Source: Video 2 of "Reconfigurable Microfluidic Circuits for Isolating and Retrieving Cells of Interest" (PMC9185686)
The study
The authors print microfluidic circuits with fluid walls (medium under the immiscible fluorocarbon FC40) on dishes, image cells in chemical gradients made by side-by-side laminar streams, and build new walls to isolate and recover chosen cells. They use mouse macrophages and Pseudomonas aeruginosa.

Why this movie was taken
It is the bacterial test case. P. aeruginosa (PAO1) attached to the glass floor of the central conduit are filmed in phase contrast, single panel, under flow at 22 °C. Medium (tryptone broth) plus a blue dye enters at left and looks dark; medium plus ciprofloxacin at 100 times the minimum inhibitory concentration (10 µg/mL) enters at right and looks light. The dye thus shows the antibiotic gradient in reverse; it extends over about 70 µm. The experiments used a 1:1 mix of YFP-labelled wild type and unlabelled ΔpilG control cells; the movie legend does not name strains, and no fluorescence is shown. The legend gives about 24 h; there is no printed clock or scale bar, and the playback interval is not stated.

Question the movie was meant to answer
How do surface-attached bacteria behave over time at different positions across an antibiotic gradient?

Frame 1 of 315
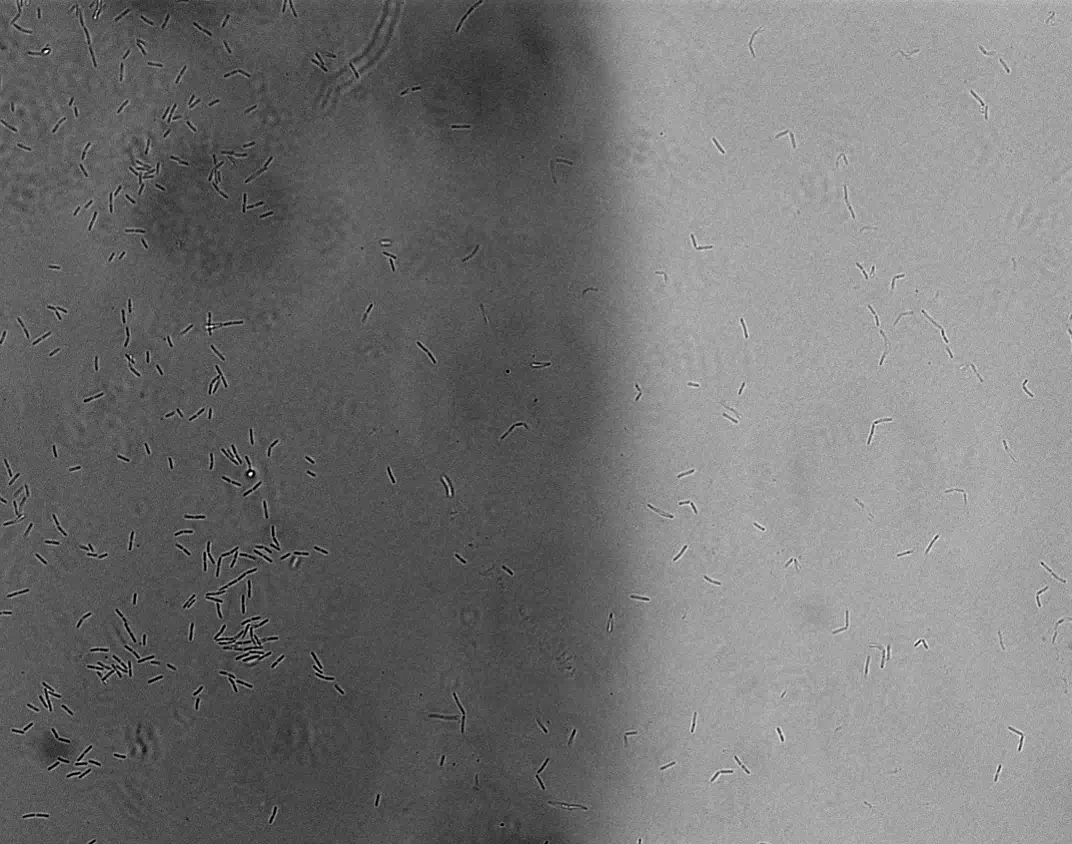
Pseudomonas aeruginosa rods sit on glass under two laminar streams, which mix only by diffusion, so each cell's position sets its ciprofloxacin dose. Attached cells normally grow, divide and crawl by twitching, extending and retracting type IV pili; PilG belongs to the chemosensory pathway that controls those pili. Ciprofloxacin traps gyrase and topoisomerase IV on cut DNA. The resulting breaks trigger the SOS response, which blocks division, so damaged cells can elongate, and many die. The test is whether cells grow, stop, die or move along the gradient.

The population is already uneven. Rods are crowded, with small clusters, deep in the drug-free stream, but sparse both near the interface and across the antibiotic stream. Growth before this frame or uneven attachment could explain this. Because the source is 100 times the MIC, about 1% of it would suffice to inhibit growth, so the inhibitory zone probably reaches into medium that still looks fully dyed.

Most cells are short, phase-dark rods, and end-to-end or V-shaped pairs on both sides suggest recent division. Some cells in the drug stream look pale and thin, perhaps from lost contents or partial detachment out of focus. One frame cannot show growth, movement or death.

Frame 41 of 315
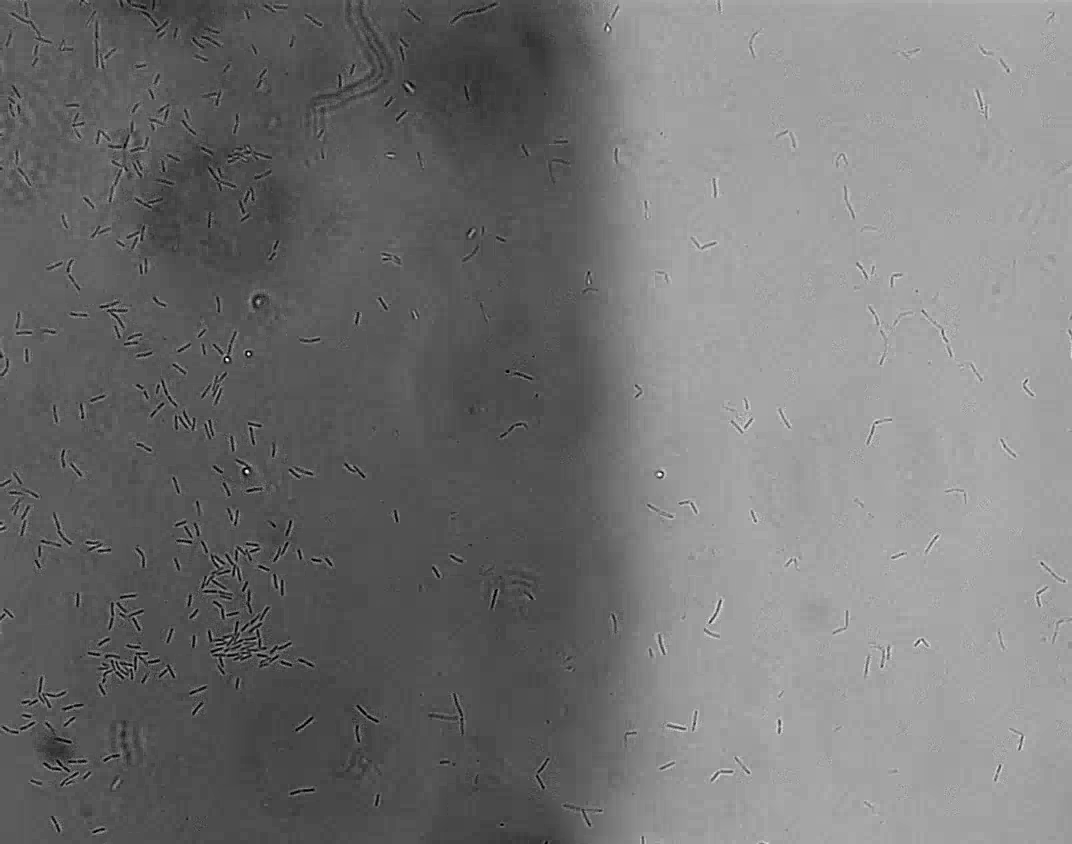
The population has split into cells that crawl and cells that have stopped. In the drug-free stream, rods change neighbours and regroup between views, and the loose clusters fill in a little, consistent with twitching plus some growth and division. Deep in the ciprofloxacin stream, most rods and V-shaped pairs keep their position, shape and length. Those pairs are therefore relics of earlier divisions, and because the pale, thin cells also stay put, partial detachment is less likely and loss of contents more so.

The boundary is mixed, and its active cells mostly head into the drug. One rod starts at the dyed edge, creeps past fixed bent cells and ends about five body lengths away, beside a stationary rod in the antibiotic stream. Two long rods in the dyed zone also advance toward the drug, lying roughly along their paths. Among rods followed near the boundary that shift more than about half a body length, 14 go drugward and 5 go back. Such gradual travel across the streams fits pilus-driven twitching, because flow runs along the interface. Immobile and crawling cells share the same local dose, so exposure history or physiological state probably matters.

In other devices, twitching in a ciprofloxacin gradient was unbiased for about 5 h before turning drugward (PMC9734745); how long these cells were exposed before filming is unknown. No clear filamentation is visible.

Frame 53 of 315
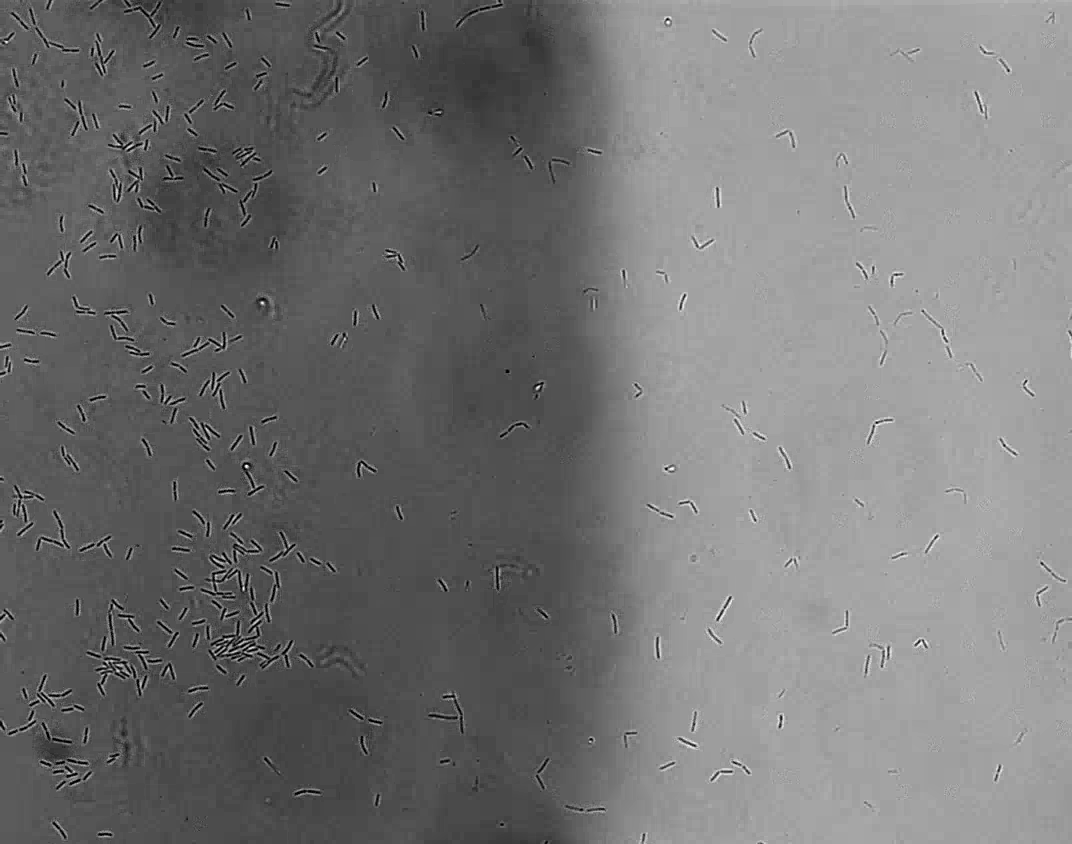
Surface crawling is reshuffling the cells around the gradient, while the drug-free colony keeps rearranging and filling in. In the dyed zone near the boundary, an end-to-end pair folds into a V, a short rod joins an existing cluster, and other rods leave. Blurred cells also come and go, suggesting brief or one-ended attachment.

On the antibiotic side, most rods in new positions can be followed back to nearby ones. The rod that crossed earlier edges along its fixed neighbour, another leaves a fixed doublet at the dyed edge, and a doublet slides one to two body lengths, mostly along the interface. Crawling therefore explains these positions better than local division or arrival from the flow, although flow may help the movement along the interface. The few cells that clearly cross toward either stream go drugward, too few here to show bias. The bent cells near the boundary and most rods deeper in the drug keep their places, as expected if ciprofloxacin has stopped growth and motility there.

One deep V-shaped pair abruptly becomes a single, paler, turned body while its neighbours stay sharp, so one partner has been lost and the other altered, probably through lysis or detachment. Several formerly pale cells darken as focus improves, so my inference of lost contents holds only for those that remain paler than their neighbours.

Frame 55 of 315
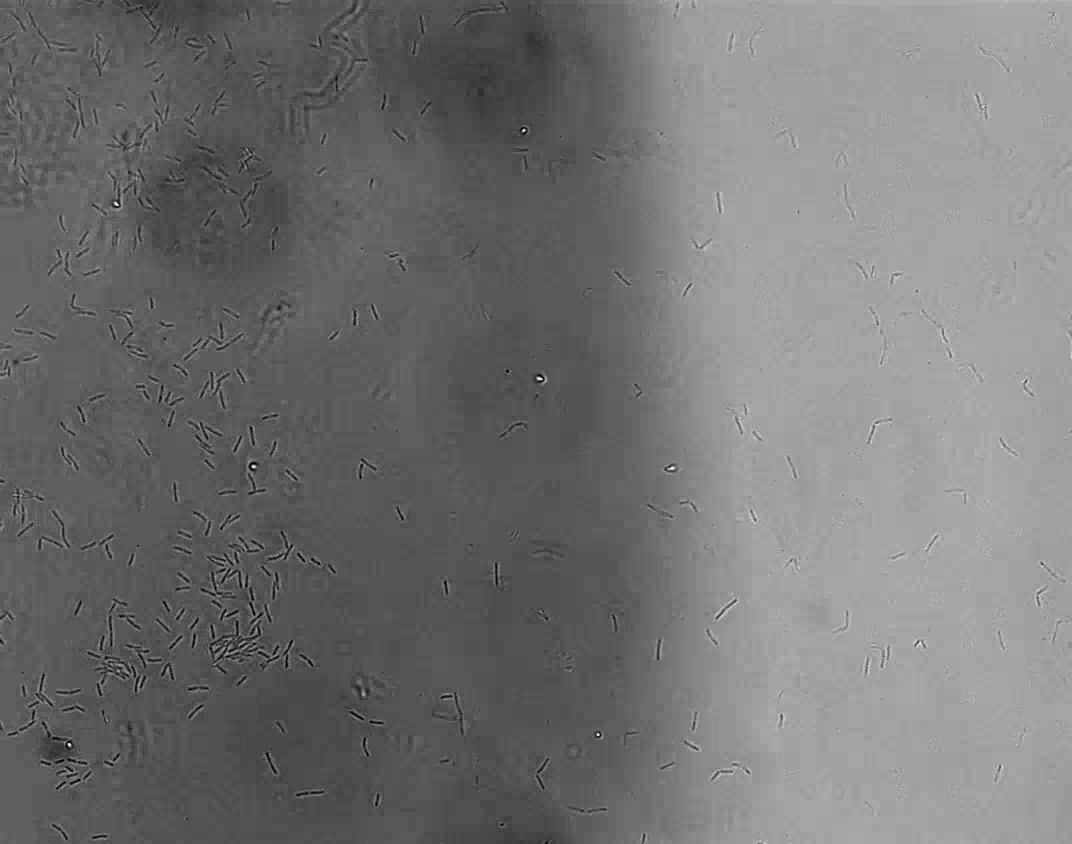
The chemical landscape has moved under cells that stayed put. Between the last two views the dyed, drug-poor stream pushes about three body lengths into the antibiotic side and its edge softens, while the immobile bent cells and pairs near the boundary keep their places. A changed balance between the two inlet flows probably shifted the interface, and slower flow, giving diffusion longer to mix the streams, could explain the softening. Those boundary cells should now see less ciprofloxacin, but none visibly resumes moving. That is expected this soon, because gyrase-linked DNA damage can outlast exposure.

Other cells near the boundary remain active or loosely held: one short rod swings from along the interface to oblique, and neighbours regroup. The drug-free colony is little changed.

The fading across the field at this step is mostly defocus and says nothing about lysis. My opening claim that position sets dose needs amending: dose depends on when a cell was there.

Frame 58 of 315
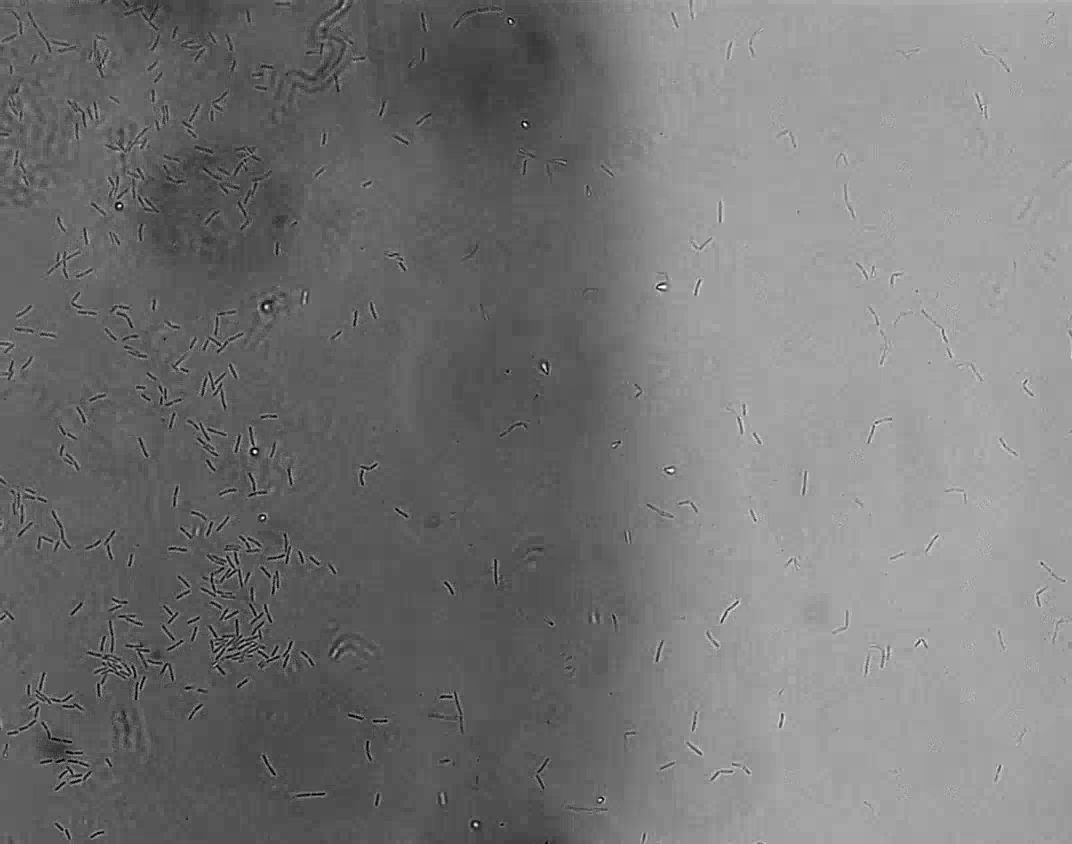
Cells on the antibiotic side are not all inert. One long rod there swings steadily past the flow direction and shifts most of a body length, deeper and downstream, in small successive steps, while the bent cells and pairs around it stay fixed. Stepwise pilus retraction could do this; flow could turn a loosely attached cell and carry it downstream, but does not easily explain the shift across the stream. Nearer the boundary, a long, straight rod kinks near its middle without clearly lengthening. It is probably two daughters giving way at the septum, finishing a division already under way, so it does not show growth in drug.

The interface meanwhile drifts back toward the drug-free side, so the earlier incursion looks like a flow fluctuation. Boundary cells therefore get intermittent rather than steadily reduced exposure.

Along the boundary, blurred rods come and go within single views, which fits exchange with the flow better than crawling. Compact bright spots that appear or wobble may be cells held upright by one pole, though particles are possible. The drug-free colony makes only small rearrangements, too few to show growth.

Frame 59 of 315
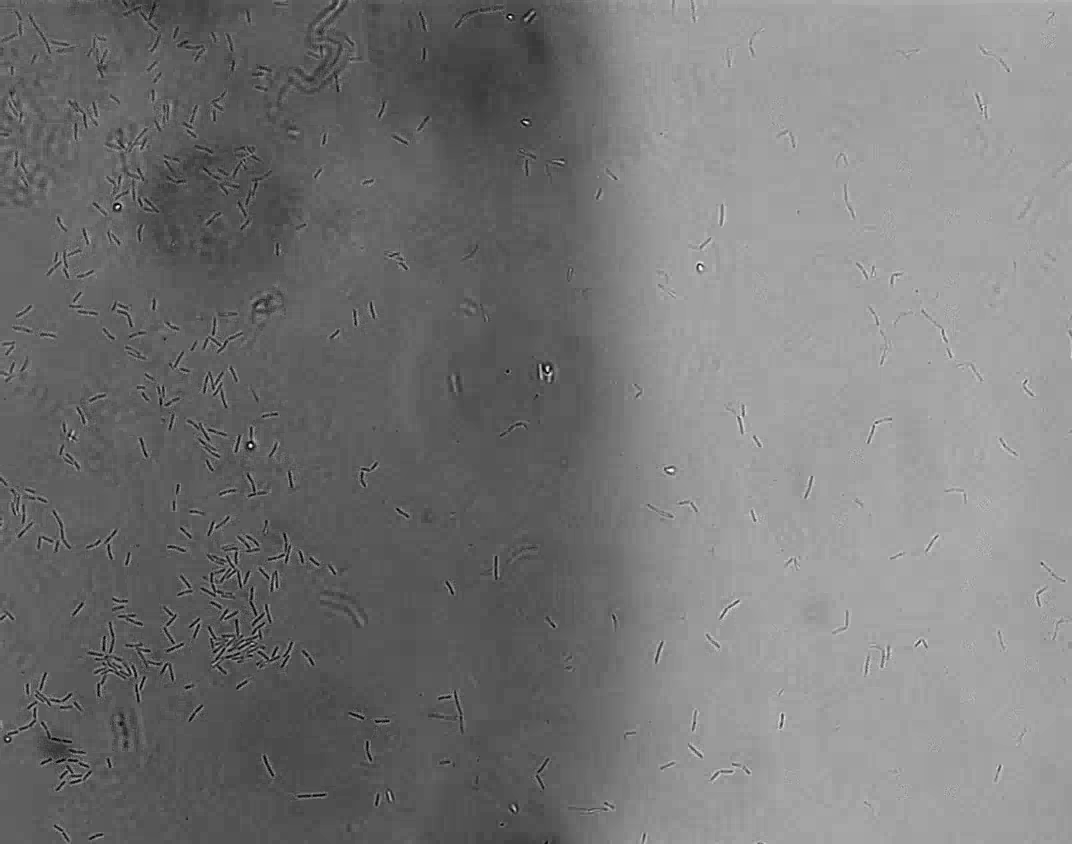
Some cells along the boundary seem to switch between lying flat and standing on one pole, so they are held by a small contact rather than glued along their length. On the drug side, a dark rod is replaced at almost the same spot by a compact bright body. Near the bottom of the boundary, a bright body gives way to a short rod, and in the dyed zone a dark dot is replaced by a full rod. This strengthens the upright-cell reading of the bright spots, although replacement between views remains possible. Such polar attachment can precede detachment; a doublet at the interface and another bright body do vanish.

Deeper in drug, the swinging rod tilts further and shifts slightly deeper again, continuing its earlier small steps, so pivoting alone does not account for it. The surrounding bent pairs and chains stay fixed.

The interface returns almost to where it lay before the incursion, probably restoring the former ciprofloxacin level around boundary cells. No response is evident yet, as expected if damage takes time to affect growth. The dense drug-free colony barely changes.

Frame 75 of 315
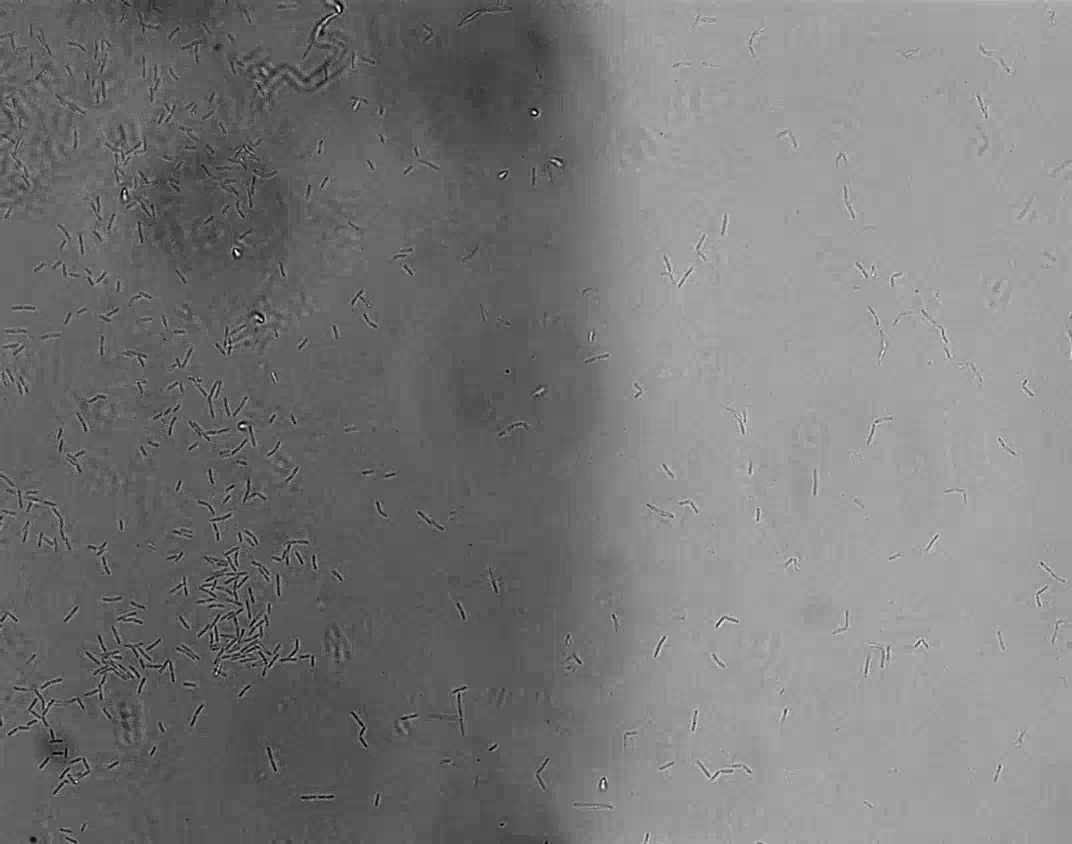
A long rod in the dyed zone crawls toward the antibiotic. It turns step by step from lying along the interface to lying across it, and ends about two and a half of its own lengths away, at the edge of the drug stream. Twitching is the likely drive, because flow along the interface would not carry it across.

The upright cells near the boundary behave as attached bacteria that can lie down. On the drug side, a compact bright body elongates, becomes a flat rod at the same spot and then stays, making a particle unlikely.

Ciprofloxacin has not stopped all movement. The swinging rod creeps out and back by about a body length, partly against the direction in which loose cells drift, and ends near where it began; that favours pilus retraction over passive drag. Another rod leaves a stationary chain and advances about two body lengths, parallel to the interface, which either twitching or flow could do.

The long kinked rod folds into a sharper V without obvious lengthening, supporting separation at an existing septum. Deeper bent pairs and chains stay fixed. The drug-free colony regroups without clear net growth, while the interface stays roughly in place.

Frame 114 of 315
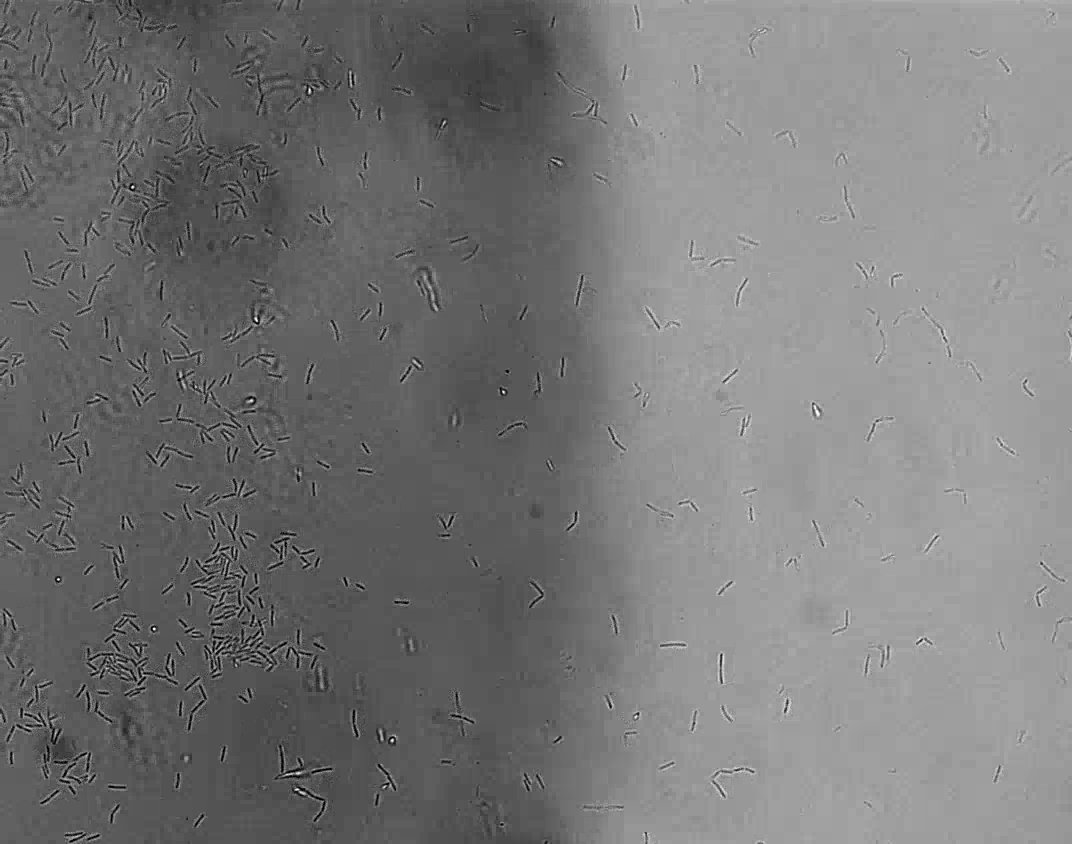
The system is now separating into a drug-free zone where bacteria build up and a boundary zone that they cross toward the drug. Rods fill gaps between the clusters far from the antibiotic, with the most obvious crowding in their upper part, so growth and division there look more convincing than before, though sharper focus contributes.

Nearer the interface, in medium that still looks dyed, cell numbers stay nearly flat: most rods move on or vanish while a bent, pale cell stays put, and few persistent clusters form. Low ciprofloxacin may prevent growth there, but onward movement alone could keep the strip sparse.

The dark rods just inside the drug stream increase, and several can be followed as they crawl in from the dyed zone. Of the rods followed near the boundary that shift more than about half a body length, 48 go drugward and 8 go back, so their movement is clearly biased. The drug gradient, the dye or conditions on the crowded side could each set that direction. One member of a side-by-side pair in the drug goes farther: it travels about four body lengths, briefly standing on end, and comes to rest against a chain deep in the antibiotic. Other deep pairs and chains remain fixed without visible elongation, consistent with lasting arrest.

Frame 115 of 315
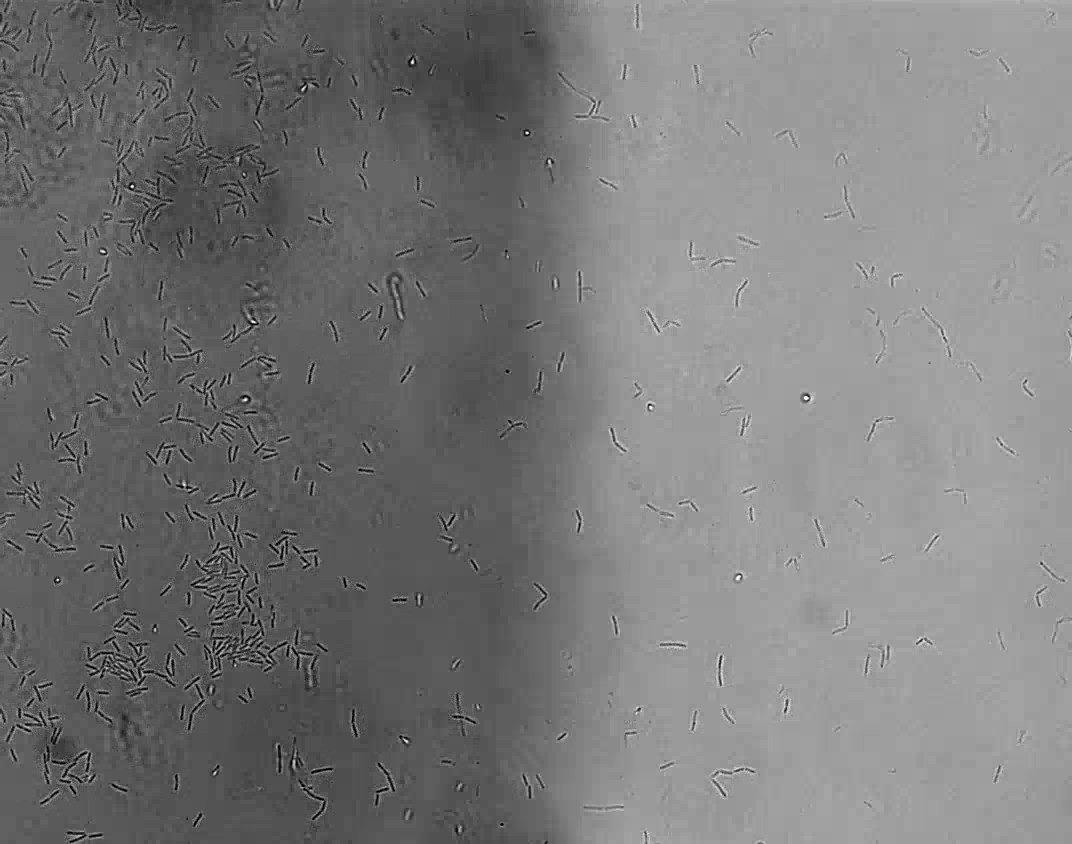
The cells near the boundary are held mainly by small contacts and keep turning over, while both flanking populations hold still. In the dyed zone, two neighbouring short rods vanish, an upright-looking body appears beside a resident rod, and a short rod comes to lie against a long bent cell. A brightly defocused cell that lay across its neighbours now points along the flow, consistent with swinging on one pole. A doublet near the interface keeps its place but changes its kink, as two daughters joined at a septum would if either is nudged by flow or pili.

On the drug side, a tilted bright rod becomes a compact spot, and another spot replaces a pale cell about a body length away, fitting upright standing, although exchange remains possible. So ciprofloxacin has not abolished movement on the surface, but flow could drive it passively.

The interface again retreats toward the drug-free side, probably exposing boundary cells to more drug. The drug-free clusters and deep arrested pairs show no visible response.

